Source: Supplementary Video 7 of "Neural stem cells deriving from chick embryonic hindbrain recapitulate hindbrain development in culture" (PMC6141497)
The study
The authors dissect hindbrains from chick embryos at about 3.5 days (stage 18 HH), dissociate them into single cells and grow them in culture, where they form multicellular clusters called neurospheres. They vary the growth conditions, stain for cell-type markers, separate subpopulations and film live cultures.

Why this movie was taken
It is part of the live-imaging description of older cultures. Hindbrains were electroporated in the egg at stage 15 HH with an mCherry plasmid, harvested at stage 18 HH, dissociated and cultured for four days before filming. Red is mCherry, which marks only the electroporated cells and their descendants; it does not report cell type. Unlabelled cells are visible only in the grey transmitted-light image. It is a single panel, with red overlaid on grey. The green circle was added by the authors to mark a region of interest. The methods give a 10x objective on an inverted confocal microscope and one image every 5 min for up to 18 h; the exact duration of this clip is not stated. No clock or scale bar is visible in the frames supplied.

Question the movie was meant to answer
How do labelled cells within a neurosphere behave over time?

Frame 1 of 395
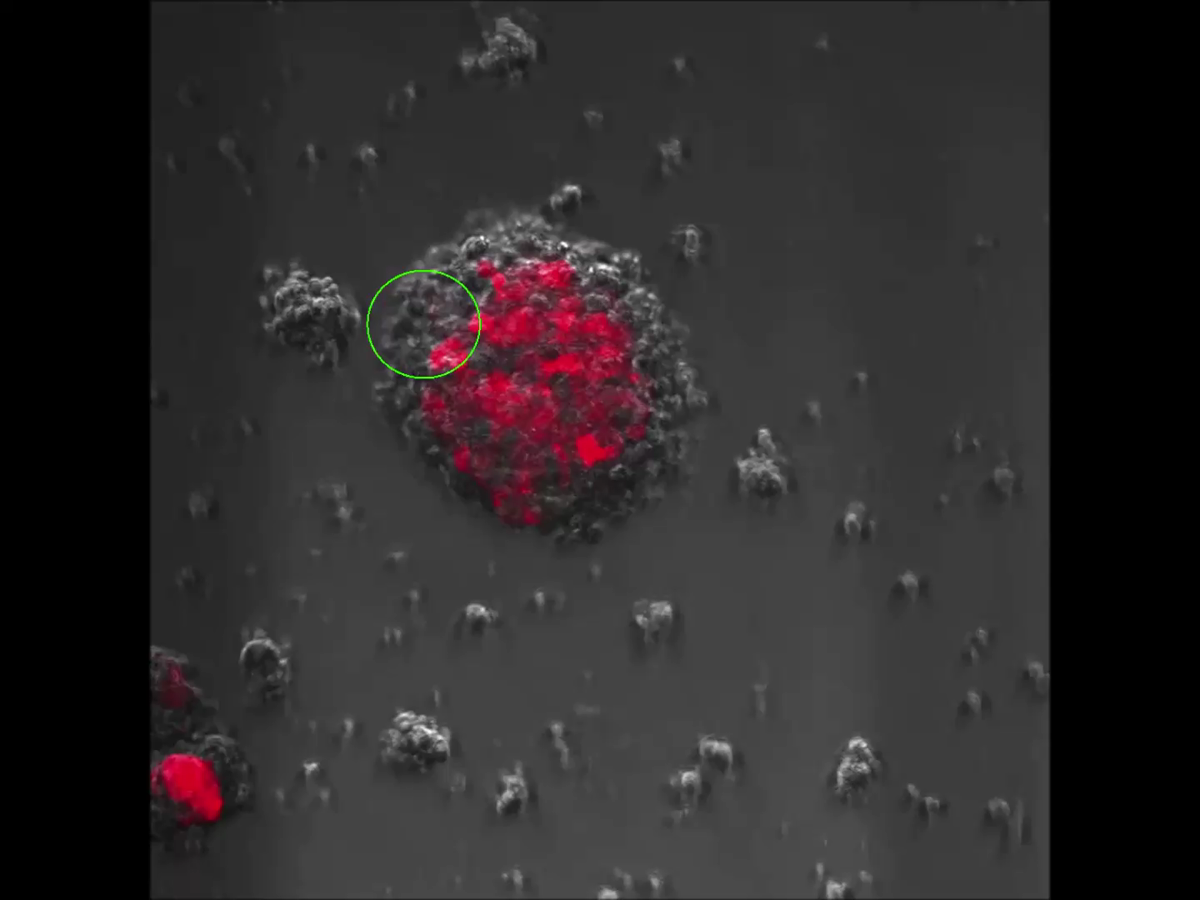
After four days in culture, the dissociated hindbrain cells have built a compact neurosphere of closely packed, rounded cells, surrounded by smaller clusters and scattered single cells or debris. In the embryo, hindbrain progenitors form a polarised neuroepithelium, divide at its ventricular surface and release neurons outward. Dissociation destroys that layout, so any order here must have been rebuilt through adhesion, sorting, division or movement.

The mCherry plasmid entered only some cells at stage 15, so it shows ancestry, not identity: unlabelled neighbours may be the same cell type. Non-integrating plasmids are usually diluted by division, so differences in brightness probably reflect plasmid dose and division history.

At the start, mCherry cells occupy much of the neurosphere's interior as a patchy, contiguous domain, while the rim is mostly unlabelled. This could reflect clonal growth, preferential adhesion or sorting of progenitors inward; an optical section through a thick cluster could also under-represent labelled cells at other depths. A second cluster at the edge of the field holds a compact, very bright group.

The circled region spans the border, with mostly unlabelled cells outside and a few labelled ones on its inner side. The film can now test whether labelled cells stay put, mix, divide or move outward across that border.

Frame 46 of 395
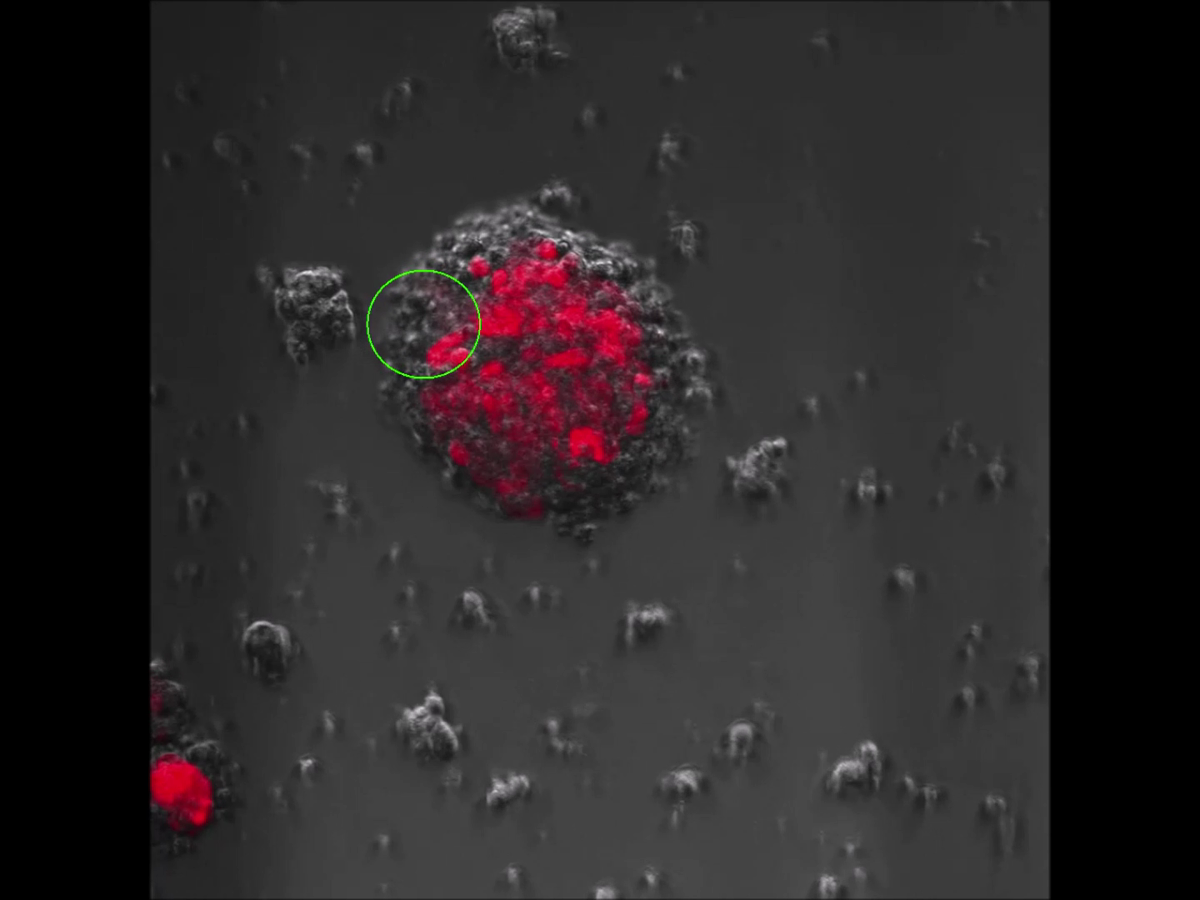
The neurosphere holds its overall arrangement while its cells shift locally, as expected of a cohesive but fluid tissue whose adhesions are continually remodelled. The mCherry domain stays largely interior and the unlabelled rim persists, so the labelled cells have not mixed freely through the cluster. At the domain's edge, though, one rounded mCherry cell or small group now stands apart from its neighbours, and another lies farther into the rim. On the opposite flank, labelled cells stand out more clearly near the rim. These cells may be migrating outward or being displaced by neighbours; movement into the focal plane is also possible.

Inside the circle, the labelled pair or small group stays at the border and looks more elongated, with faint mCherry nearby, but no clear crossing or division is visible. The very bright interior group changes outline without dispersing. Several unlabelled satellite clusters also reshape, and some become rounder, probably through actomyosin contractility and cell–cell adhesion, although rolling could contribute.

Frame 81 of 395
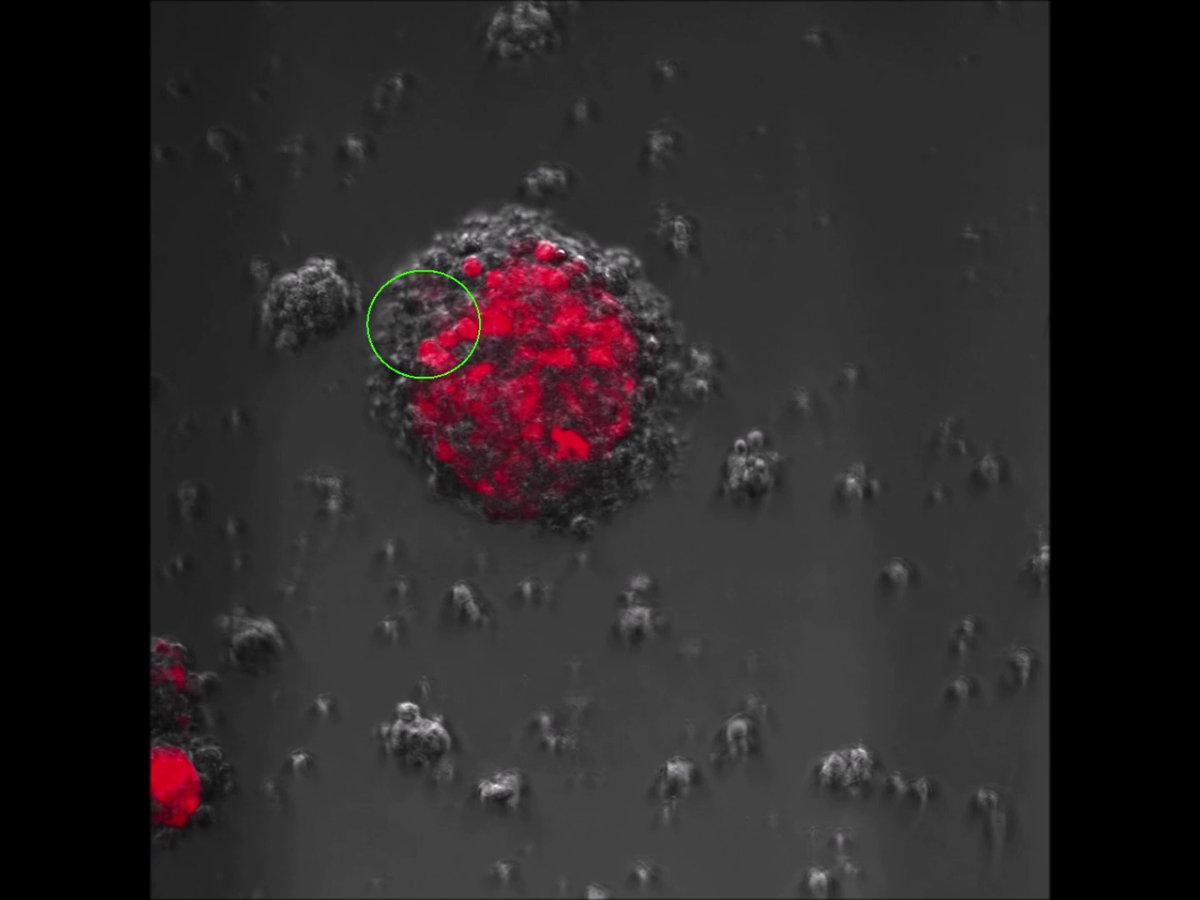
The labelled cells at the circled border are rearranging as linked individuals: the elongated pair resolves into a short chain of rounded mCherry cells, with the outermost in the rim and the innermost against the labelled interior. Cells probably slide past one another while keeping contact, as cadherin junctions are remodelled and actomyosin pulls. Division could also add cells to the chain, but no clear mitotic split is visible, and cells may have entered the focal plane. The whole field drifts slightly in the same direction, so true outward travel is smaller than it looks against the fixed circle.

Elsewhere, the labelled domain remains interior. The rounded mCherry cell near the rim remains separate, so its isolation is not a momentary fluctuation. The neighbouring unlabelled cluster becomes rounder and the gap to the neurosphere narrows without fusion, consistent with adhesion and cortical tension reshaping it. In the cluster at the field's edge, additional labelled cells become visible beside the still compact bright group, through movement or a change of focal depth.

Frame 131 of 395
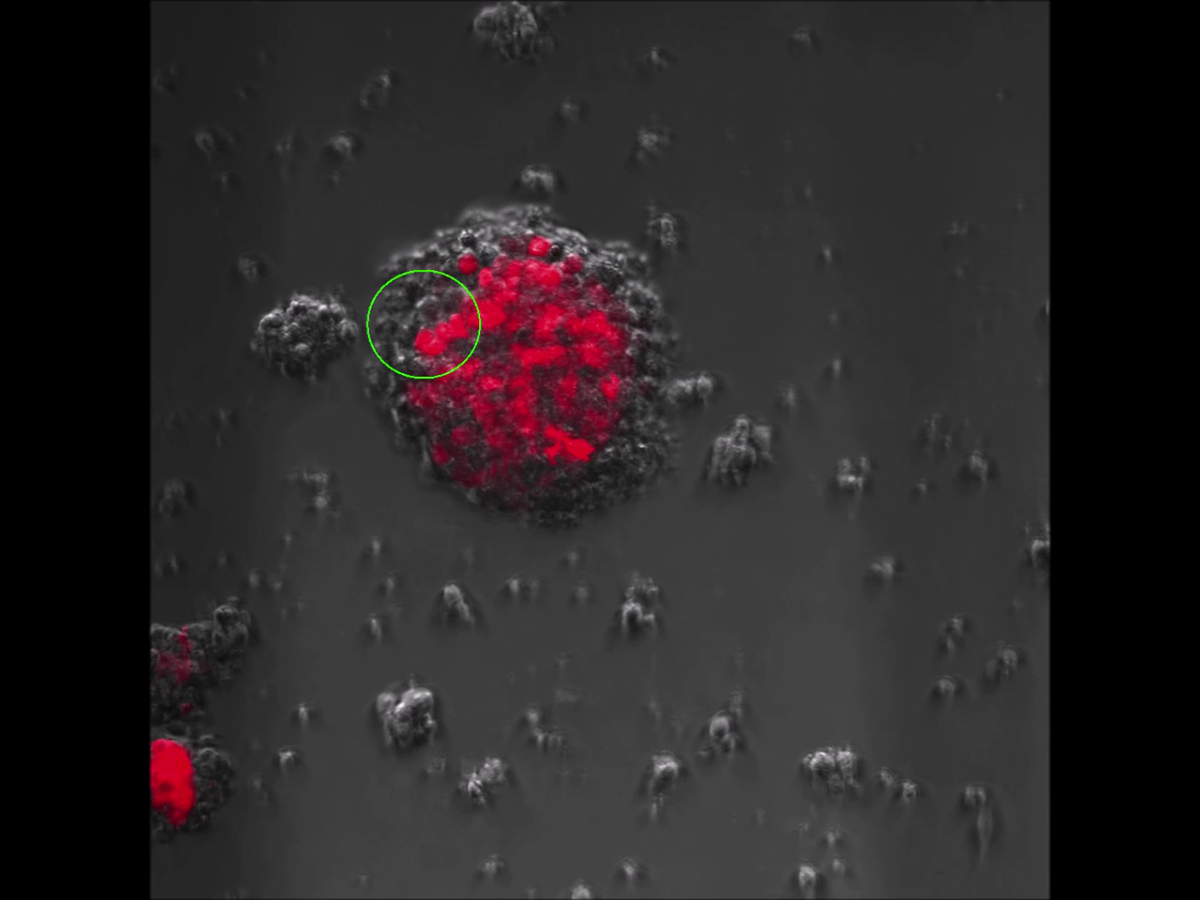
The labelled chain at the circled border holds together as a cohesive unit rather than dispersing. Its rounded mCherry cells remain in contact from the labelled interior into the rim, and the outermost shifts by roughly the drift of nearby debris, so there is no clear net outward migration. Cadherin-type adhesion probably keeps them linked while they jostle; no division is apparent. The separate mCherry cell near the rim also stays there.

On the flank opposite it, the labelled domain becomes fainter and its margin recedes, leaving a broader unlabelled rim. Cells may be moving inward or rolling out of the focal plane; simple loss of reporter would not explain such a local change.

Clusters also grow by joining. At the field's edge, an unlabelled cluster closes in on the partly labelled one and merges its outline with it, without visible mixing yet. Beside the neurosphere, the unlabelled cluster extends a lobe toward it, then stays elongated across a narrow gap, so its earlier rounding was temporary.

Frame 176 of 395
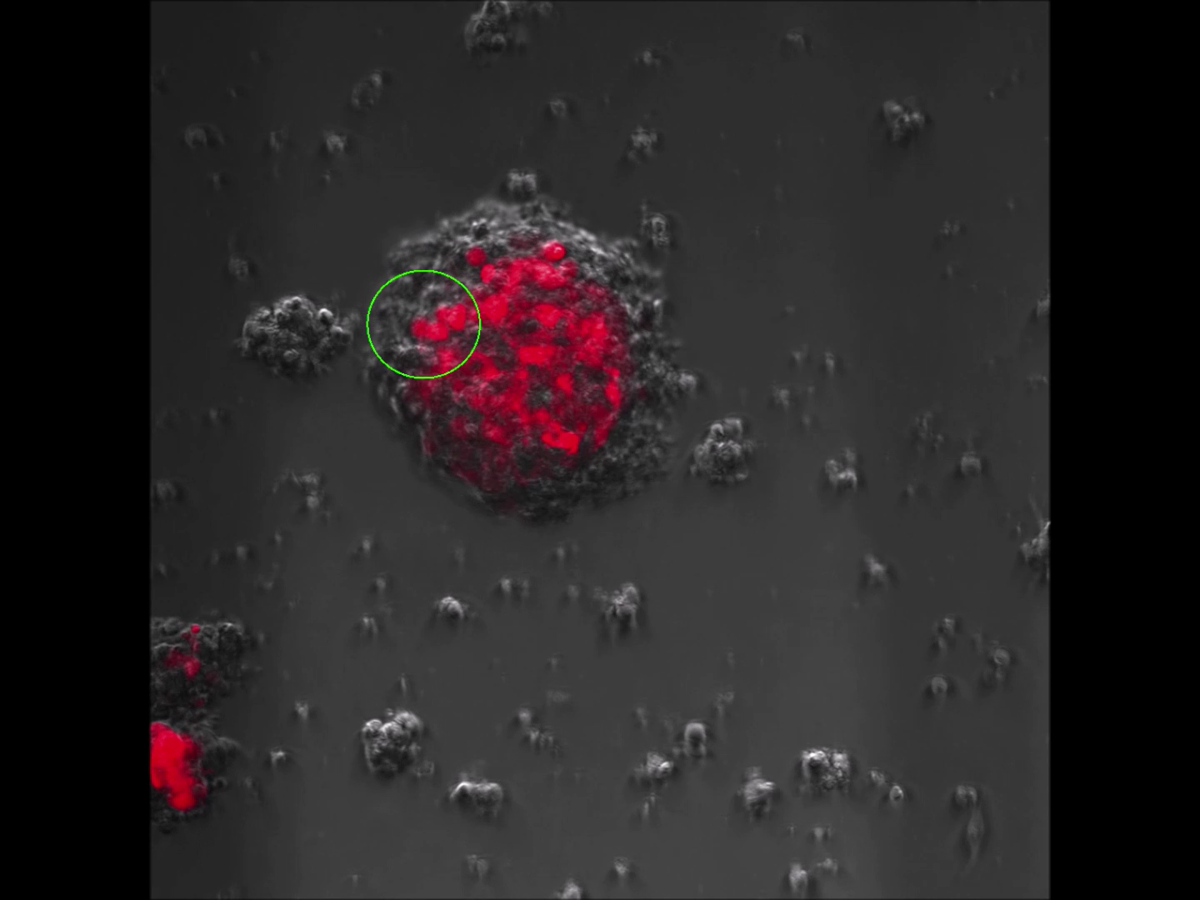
The neurosphere begins to turn as one body, by about 3°. Neighbouring mCherry cells travel together around the border instead of outward through it, and the interior turns with them, so the motion is not confined to an outer layer. In the circle, the chain stays connected to the labelled interior but shifts along the border and slightly inward. On the adjoining flank, the isolated labelled cell and a second, newly distinct rounded cell move in the same rotational sense. Most of this happens late and runs against the field drift, while the bright interior group on the far side hardly moves. That argues against stage drift and suggests a small rotation, with adherent cells probably pulled along by their neighbours' junctions and contractility. The cluster tilting or rolling could look similar.

Inside the mCherry domain, unlabelled gaps are clearer, so the domain is probably a mosaic and not a solid clone. A small change in focal plane could also expose them.

A small unlabelled cluster now touches the neurosphere's rim. The larger neighbour reaches toward it and pulls back without fusing, so contact does not yet mean incorporation.

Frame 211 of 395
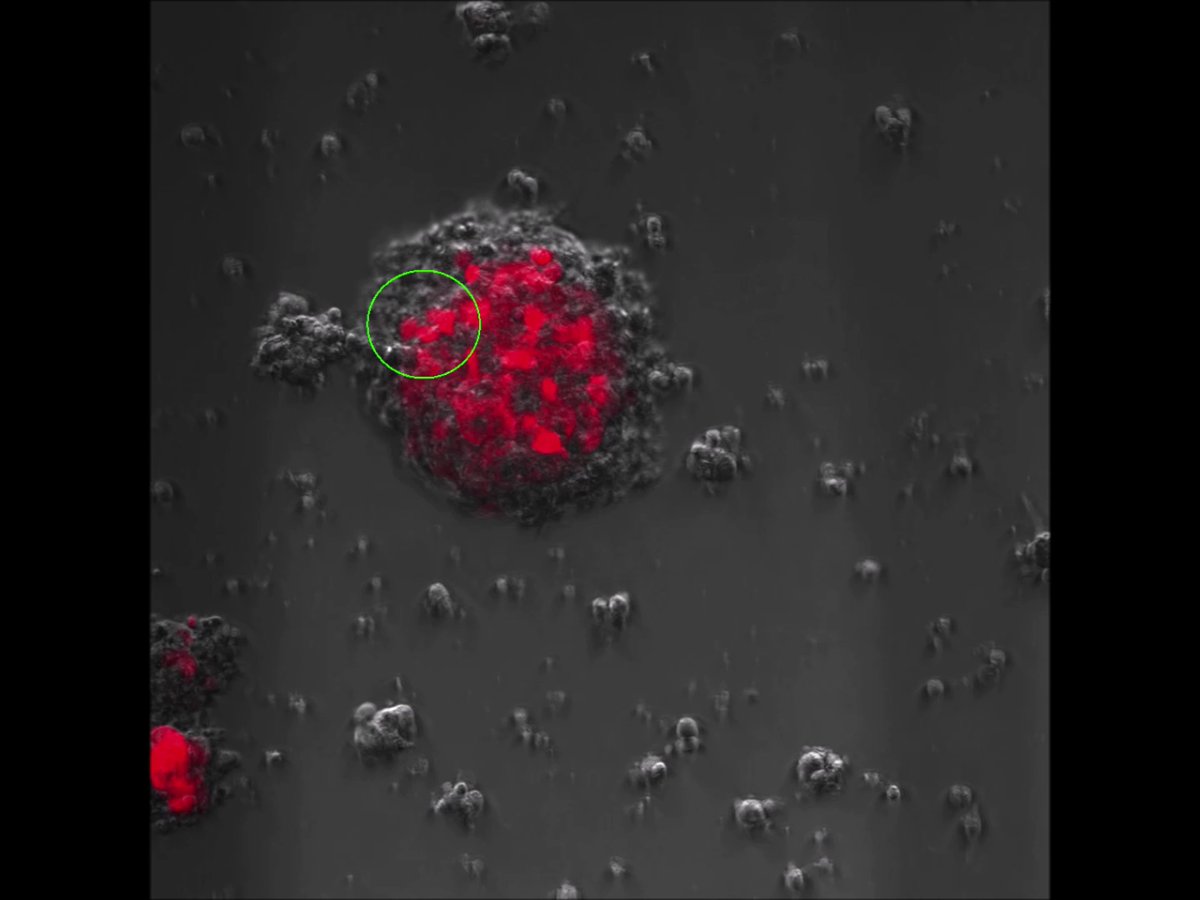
The large unlabelled neighbour now pulls itself up to the neurosphere. Its lobe reaches the rim early in the interval and this time stays, while its far side is drawn in behind, against the slight field drift. This looks like the start of adhesion, probably cadherin contacts reinforced by actomyosin pulling, but a narrow neck still separates the two and no cells visibly mix.

The rotation does not clearly continue. Late in the interval the circled chain, the two rounded mCherry cells near the rim and the bright interior group all shift toward the neighbour by similar amounts, more than nearby debris. That fits the neurosphere being tugged or rolling as a whole better than individual migration. The chain loosens slightly but keeps contact with the labelled interior, so net outward escape is still not evident.

One isolated mCherry cell dims locally, probably by sinking out of focus or under neighbours. The unlabelled gaps in the labelled domain persist, which supports a mosaic.

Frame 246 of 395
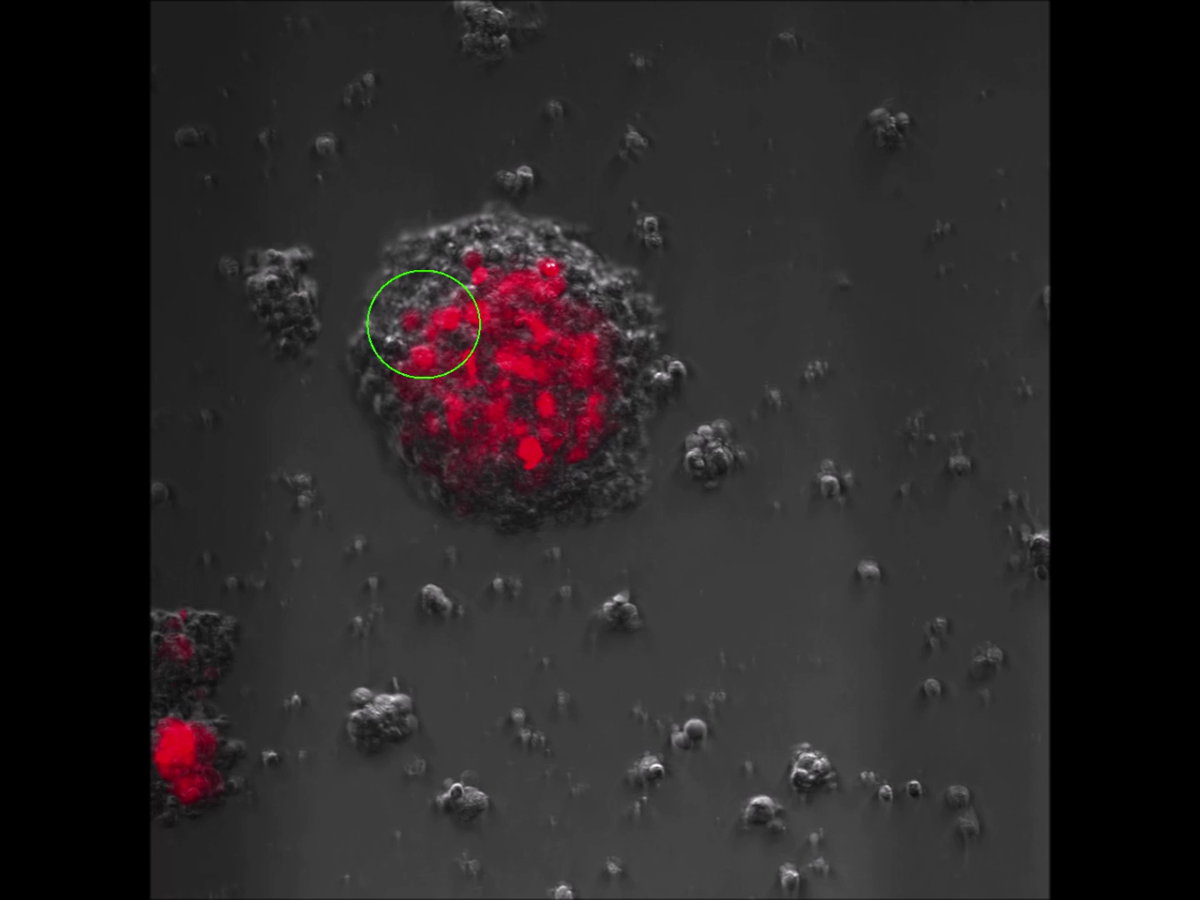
The neighbouring cluster's attachment fails. Its neck stretches thin and parts about a third of the way through the interval, then the cluster pulls its lobe back and swings round with its long side facing the rim. The contact I read as the start of adhesion was therefore a transient tether, probably too few cadherin junctions to hold against the cluster's own contractility.

The neurosphere now turns more clearly as a whole, by roughly 7°. mCherry cells near one rim move against the field drift while the bright interior group opposite moves the other way, and circled cells shift slightly along the border. Opposed movement on the two sides supports true rotation over tugging, probably from cell traction, though tilting may contribute.

In the circle the chain breaks up. Its outermost cell now sits apart in the rim and loses about a third of its mCherry signal, and another rounded labelled cell becomes distinct nearby. The outermost has barely travelled outward relative to the rest of the neurosphere, so local rearrangement explains the gap better than migration. The isolated mCherry cell near the rim stays dim. Other labelled cells hold their brightness, so these two have more likely sunk or been covered than bleached.

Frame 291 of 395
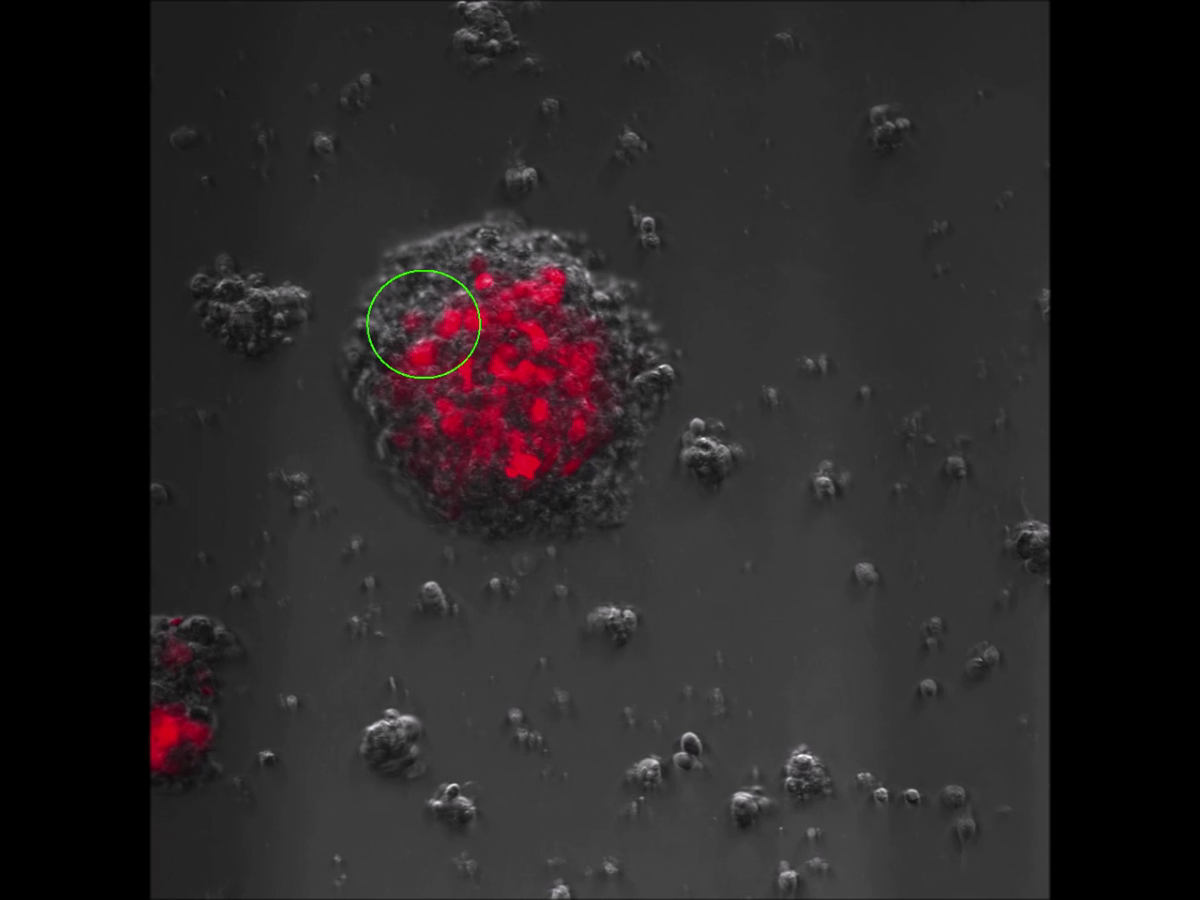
The large unlabelled neighbour repeats its attempt to join and fails again. It swings a lobe back to the neurosphere's rim about a third of the way through the interval, stays stretched toward it briefly, then retracts and moves farther off, well beyond the field drift. Its cells are evidently motile as a cohesive group; probably their traction and contractility outcompete weak new contacts at the rim. On the opposite flank, a small cluster stays attached to the rim as a short projecting arm. That makes it a better candidate for incorporation, though it does not sink in and mixing is not visible.

The neurosphere keeps turning in the same sense but more slowly, by only 2–3°: mCherry cells near one rim and the bright group opposite move in opposing directions. Circled cells barely shift and stay at the border. The outermost dims further, more likely from sinking or being covered than from reporter loss, so outward migration remains unsupported.

Lower in the field, a lobed unlabelled cluster becomes more compact and rounder, as adhesion and cortical tension would produce.

